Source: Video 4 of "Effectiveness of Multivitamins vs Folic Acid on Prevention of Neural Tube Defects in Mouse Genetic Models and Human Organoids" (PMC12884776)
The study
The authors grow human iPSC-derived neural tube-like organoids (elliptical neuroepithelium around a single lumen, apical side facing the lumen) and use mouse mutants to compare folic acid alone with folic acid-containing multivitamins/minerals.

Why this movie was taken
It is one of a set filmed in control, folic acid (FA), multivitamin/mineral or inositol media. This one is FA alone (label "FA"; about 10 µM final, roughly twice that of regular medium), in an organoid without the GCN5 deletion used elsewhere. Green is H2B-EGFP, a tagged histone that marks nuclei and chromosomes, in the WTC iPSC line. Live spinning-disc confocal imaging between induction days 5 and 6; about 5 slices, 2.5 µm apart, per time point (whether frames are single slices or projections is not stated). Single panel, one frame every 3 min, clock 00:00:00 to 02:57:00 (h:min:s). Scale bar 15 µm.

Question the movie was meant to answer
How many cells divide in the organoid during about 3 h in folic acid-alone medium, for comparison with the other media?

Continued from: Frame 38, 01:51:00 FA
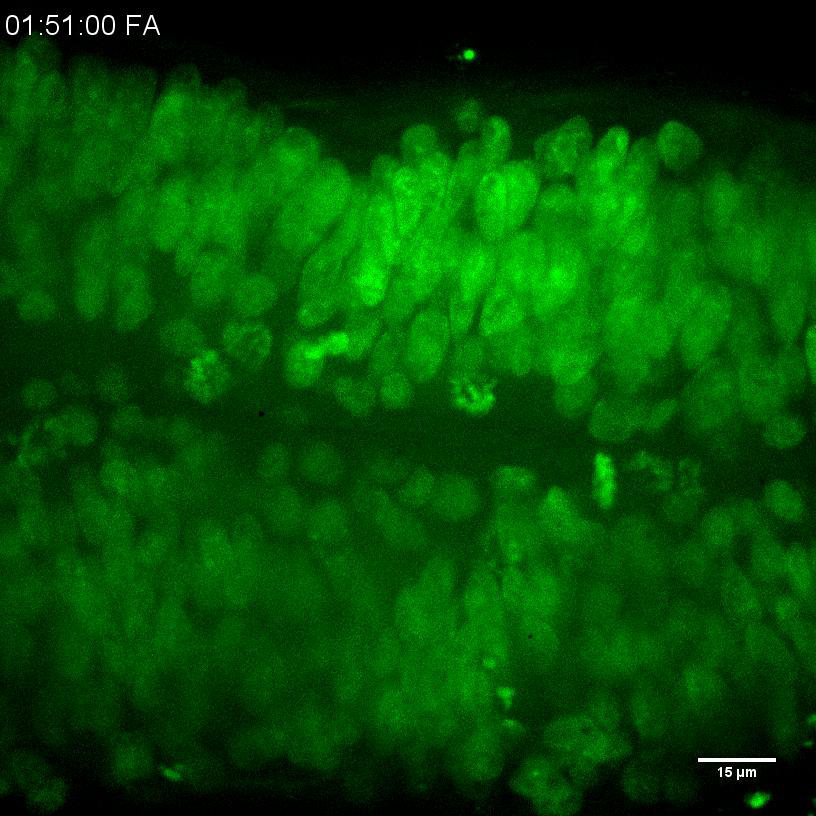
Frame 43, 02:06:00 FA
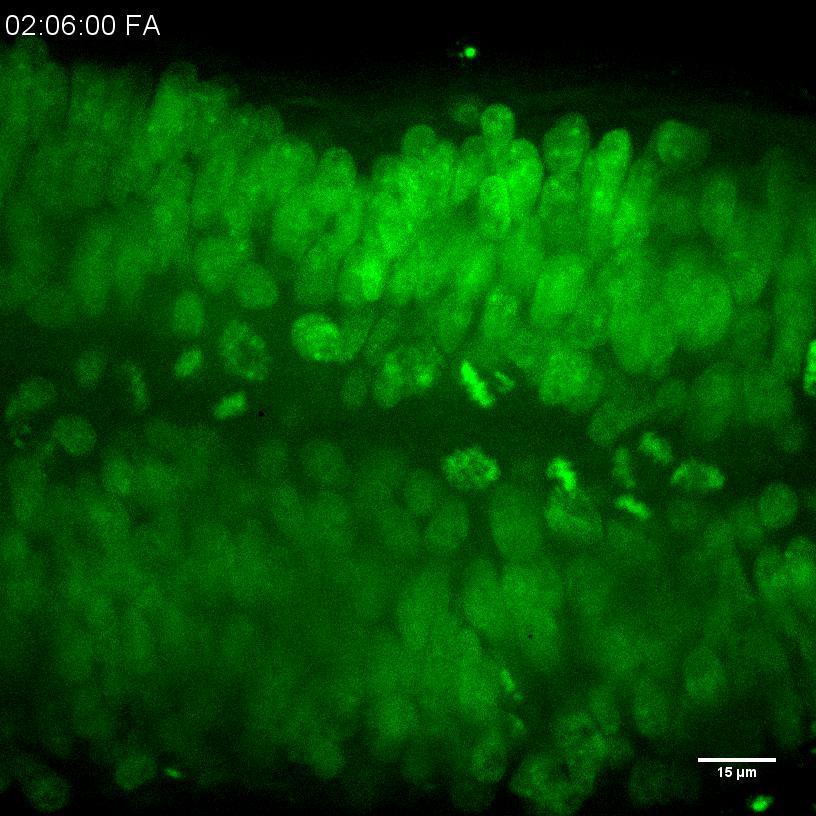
Neighbouring progenitors in the lower wall have divided on steeply different axes. The edge-on plate held for at least nine minutes, then split between 01:57 and 02:00; its sister sets stopped about 12 µm apart along the epithelium, so its spindle kept the predicted orientation. Beside it, a plate formed by 01:54 and split by 02:03 into parallel bars about 12 µm apart, one nearer the lumen and one deeper. That spindle was close to apicobasal, although the axis alone does not establish an asymmetric fate.

In the upper wall, one lumen-side rosette became two bars about 11 µm apart by 02:03, while the other remains an open ring or rosette, probably in prometaphase. Farther along, a rosette folded into a V, then a sharp bar with a smaller fragment beside it: either chromosomes still congressing or early anaphase.

Not every condensed cell fares the same. At the lumen's near end, clumped chromatin thinned to a rim of bright granules around a dark centre and, by 02:06, to a small broken ring about 5 µm across. No plate or sister sets formed, so this cell may be dying, although chromosomes leaving the plane could look similar.

New rosettes along the lower apical surface and speckled upper-wall nuclei suggest continued mitotic entry, though focus could contribute.

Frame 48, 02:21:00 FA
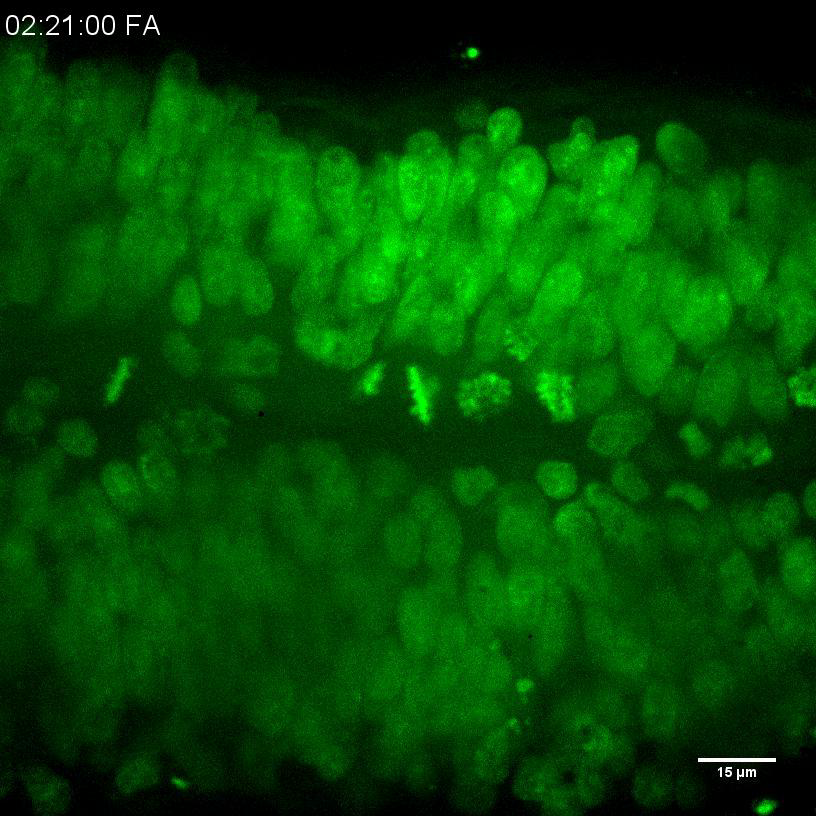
Plates and rosettes on both sides reached segregation or its aftermath, while upper-wall progenitors massed at alignment. One lower rosette became a plate by 02:09 and split by 02:12; its sets stopped about 10–11 µm apart, one deep and one near the lumen, a nearly apicobasal division. A second rosette broke into two masses between 02:06 and 02:09, probably anaphase; the deeper mass became a pale oval by 02:21. The earlier side-by-side daughters also smoothed and rounded, fitting nuclear re-formation about 20 minutes after anaphase.

In the upper wall, the sharp bar with a fragment opened into a broad rosette without separating, so early anaphase now looks unlikely; its plate probably turned face-on. The next nucleus condensed into threads by 02:12 and a ragged plate by 02:21. On its other side, tangled chromatin resolved into two neighbouring cells. One now holds a long, unsplit plate, about as upright as an edge-on plate can be, so its spindle would lie along the epithelium. The other probably divided by 02:18: a short bar lies on one side of that plate and a fainter mass just beyond it, about 12 µm apart. Farther along, another plate has stayed unsplit since 02:12, awaiting anaphase.

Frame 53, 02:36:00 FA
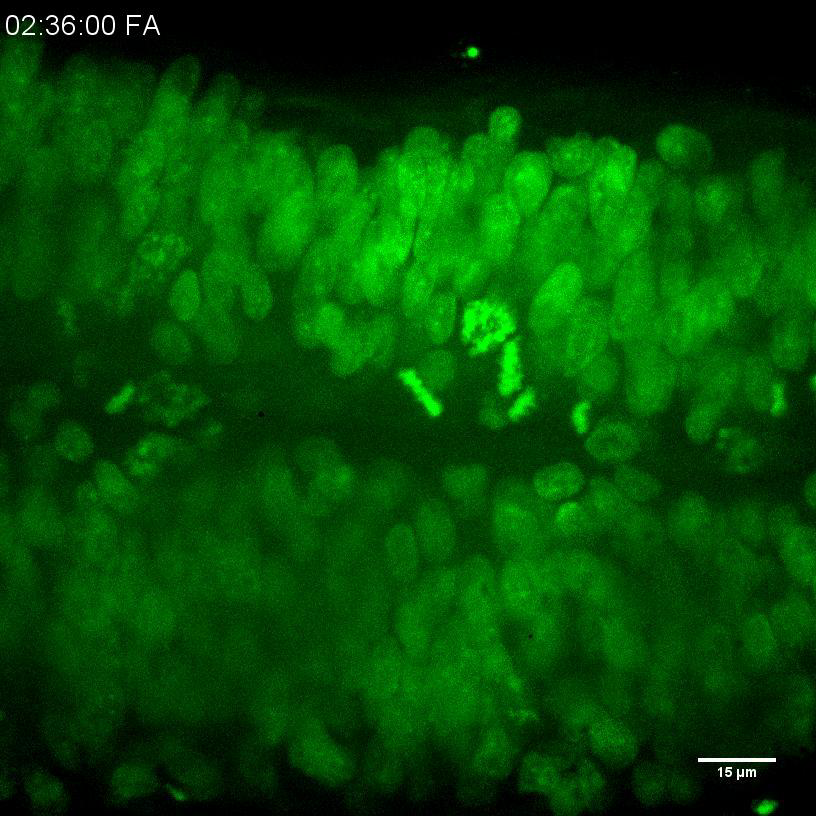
The mitoses massed at alignment are releasing one at a time, as expected if each cell satisfies its spindle checkpoint alone. In the upper wall, the broad rosette broke into two masses by 02:24 that then paled and rounded, probably anaphase followed by nuclear re-formation. Its neighbour's ragged plate sharpened by 02:24, held about six minutes, then split by 02:33 into bars now about 11–12 µm apart, a side-by-side division.

The adjacent long plate has waited at least 15 minutes while rocking, and it now leans about 30° from its upright position at 02:21, so its spindle axis is moving away from the plane of the epithelium and is not yet fixed. The shorter bar beside it and the fainter mass on its other side both became pale, rounded nuclei by about 02:30, supporting a completed division there. Farther along, the plate held since 02:12 split obliquely by 02:30.

Deeper in the wall, two progenitors condensed nearly in tandem: one has formed a plate above the new sister set, and the other a broad rosette, probably prometaphase. Clumped nuclei elsewhere suggest continuing entry, though focus may contribute.

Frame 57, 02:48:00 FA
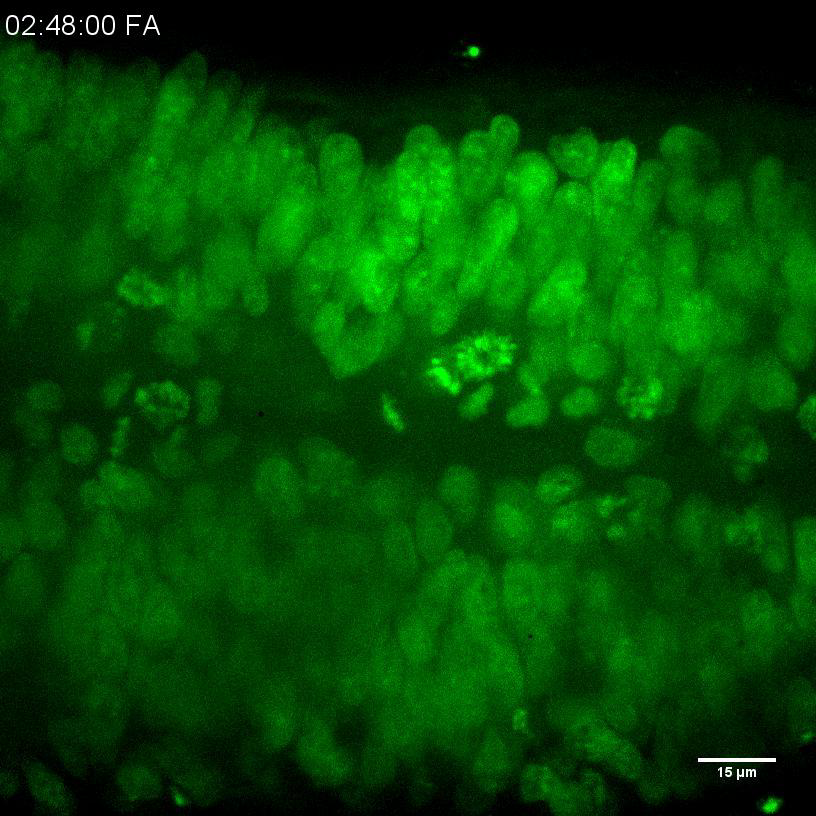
The long-waiting upper-wall plate has finally entered anaphase after at least 27 minutes at alignment. It thickened by 02:45 and split by 02:48 into sister sets about 12 µm apart. One set lies nearer the lumen and one deeper, roughly 45° to the lumen's axis, matching the lean the plate had taken up. Its rocking spindle therefore ended oblique, although it first lay nearly along the epithelium.

Its neighbour divided sooner: the plate broadened at 02:39, probably tilting or just separating, and gave two bars about 9 µm apart by 02:42 and 11 µm by 02:45, along the epithelium. Between these divisions, the rosette cell has kept an unsplit ring of chromosomes that never held as an edge-on plate, while moving about 6 µm toward the lumen. This directly shows apical movement continuing after condensation. The sister sets formed by 02:33 have paled and rounded, fitting nuclear re-formation within 15 minutes.

At the lumen's near end, on the lower side, another bar opened into a ring by 02:45 and split by 02:48 into two thin bars about 11 µm apart, a further side-by-side division. Farther along, a rosette appeared at the upper apical surface by 02:48, and clumped chromatin appeared in the lower wall, probably new mitotic entry, though focus may contribute.

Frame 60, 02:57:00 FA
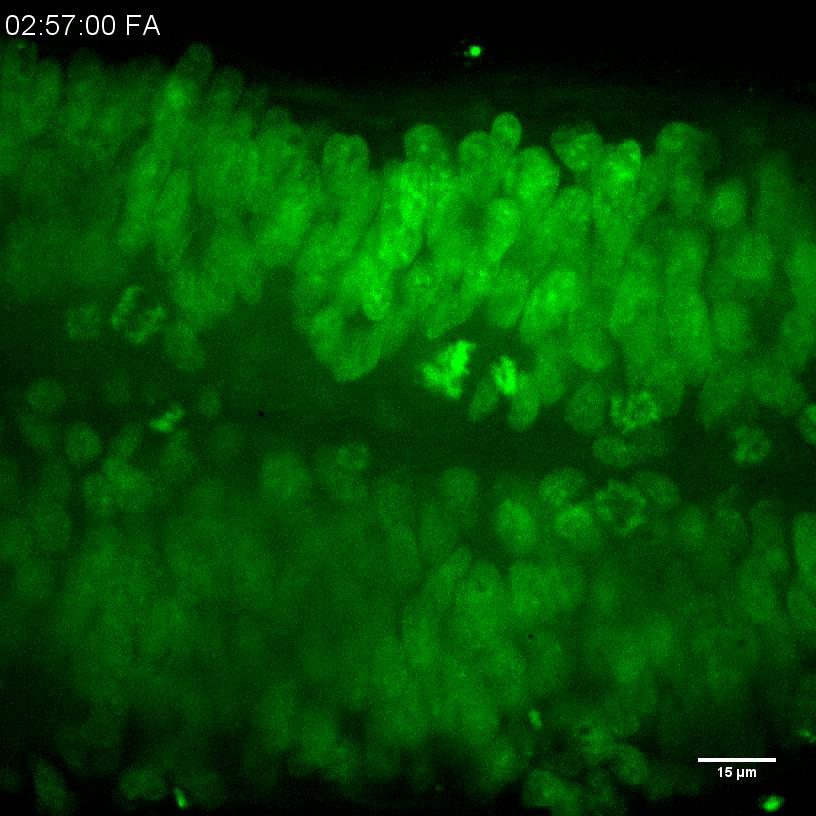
The progenitor I described as held in prometaphase has probably divided, beside the sister set of its just-divided neighbour. Its ring of chromosomes was still whole at 02:51; by 02:54 two ragged masses lay either side of that site, and by 02:57 they were about 9 µm apart along the epithelium, the farther one bar-like. The earlier ring may therefore have been a metaphase plate seen face-on. The neighbour's other sister set has faded, probably leaving focus.

Elsewhere in the upper wall, clumped chromosomes aligned into a plate by 02:51, which turned, then opened into two ragged lines by 02:57: early anaphase or tilting. Across from it, a rosette narrowed to a bar, probably reaching alignment.

The lower wall's clumped chromatin gathered into a ring, supporting mitotic entry, while the newer upper-wall rosette remains in prometaphase. Divisions thus continue asynchronously to the end, so folic acid alone permits sustained proliferation; whether it alters the rate needs the other media.

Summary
The organoid is a pseudostratified neuroepithelium: progenitor nuclei lie at many depths in two walls, but mitotic figures gather along the apical surface facing the lumen. H2B-EGFP showed chromosomes condensing, gathering into rosettes and plates, splitting, then paling as nuclei re-formed. This apical bias fits interkinetic nuclear migration, although few nuclei could be followed through the journey.

Anaphase was fast and stereotyped: sister sets usually reached about 10–13 µm apart within 3–6 minutes, then nearly stopped, and nuclei re-formed within roughly 12–20 minutes. Waiting before anaphase varied much more, from about 6 minutes to at least 27, presumably because each cell satisfies its own spindle checkpoint. One upper-wall ring stayed condensed for about 40 minutes (00:54–01:36) without a clear anaphase.

Divisions occurred from the first minutes to the last, with clusters around 00:24–00:30, 00:57–01:00, 01:30–01:36, 02:00–02:12 and 02:42–02:54. Roughly two-fifths placed daughters within 30° of the lumen's axis; the rest were oblique, and several were nearly apicobasal. New mitotic cells were still present at 02:57. One condensed cell at the lumen's near end may have died (01:51–02:09), but it could have left the plane.

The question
Partly answered. I count about 30 divisions with both sister sets in view in 2 h 57 min, and roughly 40 with probable ones. Clear examples split at 00:18, 00:24 (two), 00:45, 00:57 (two), 01:18 (two), 01:30, 01:33, 02:00, 02:03, 02:12, 02:33, 02:42 and 02:48 (two). Less certain ones include the far-end cell at 00:30, the plate-side pair at 02:18, the rosette at 02:24 and single sister sets at the field's edge.

The count covers only the imaged depth and field, and crowding hid some sister sets. The total number of nuclei is unknown, so this is not a division rate. Dividing cells show that folic acid alone permits proliferation. The companion control movie shows visibly fewer mitotic figures and the multivitamin movie more, but each is one organoid cut differently, so they cannot establish an effect of the medium.

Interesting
Some progenitors condensed, and one entered anaphase, before fully reaching the lumen (00:45–00:57); another rosette moved about 6 µm apically by 02:48. Mitotic timing may be partly uncoupled from nuclear arrival. Moderately sure, since the lumen curves. Test: three-dimensional tracking with apical and membrane markers.

The longest-waiting plate (02:18–02:48) began with its spindle nearly along the epithelium, leaned by about 30° and divided obliquely. Waiting therefore did not improve side-by-side alignment here; slow chromosome attachment could explain the delay instead. Sure of the timing and the projected angles, unsure of the cause. Test: image spindles and kinetochores, then inhibit the checkpoint kinase MPS1 or disturb LGN/NuMA.

Oblique and steep divisions are commoner than expected: in human cerebral organoids most apical divisions deviate less than 30° from a cleavage perpendicular to the apical surface (PMC5110243). The excess could reflect local crowding, a different tissue stage, or merely a curved apical surface seen in projection. Fairly sure of the projected angles, unsure of their meaning. Test: measure axes in three dimensions relative to the apical surface and follow daughters with fate reporters.

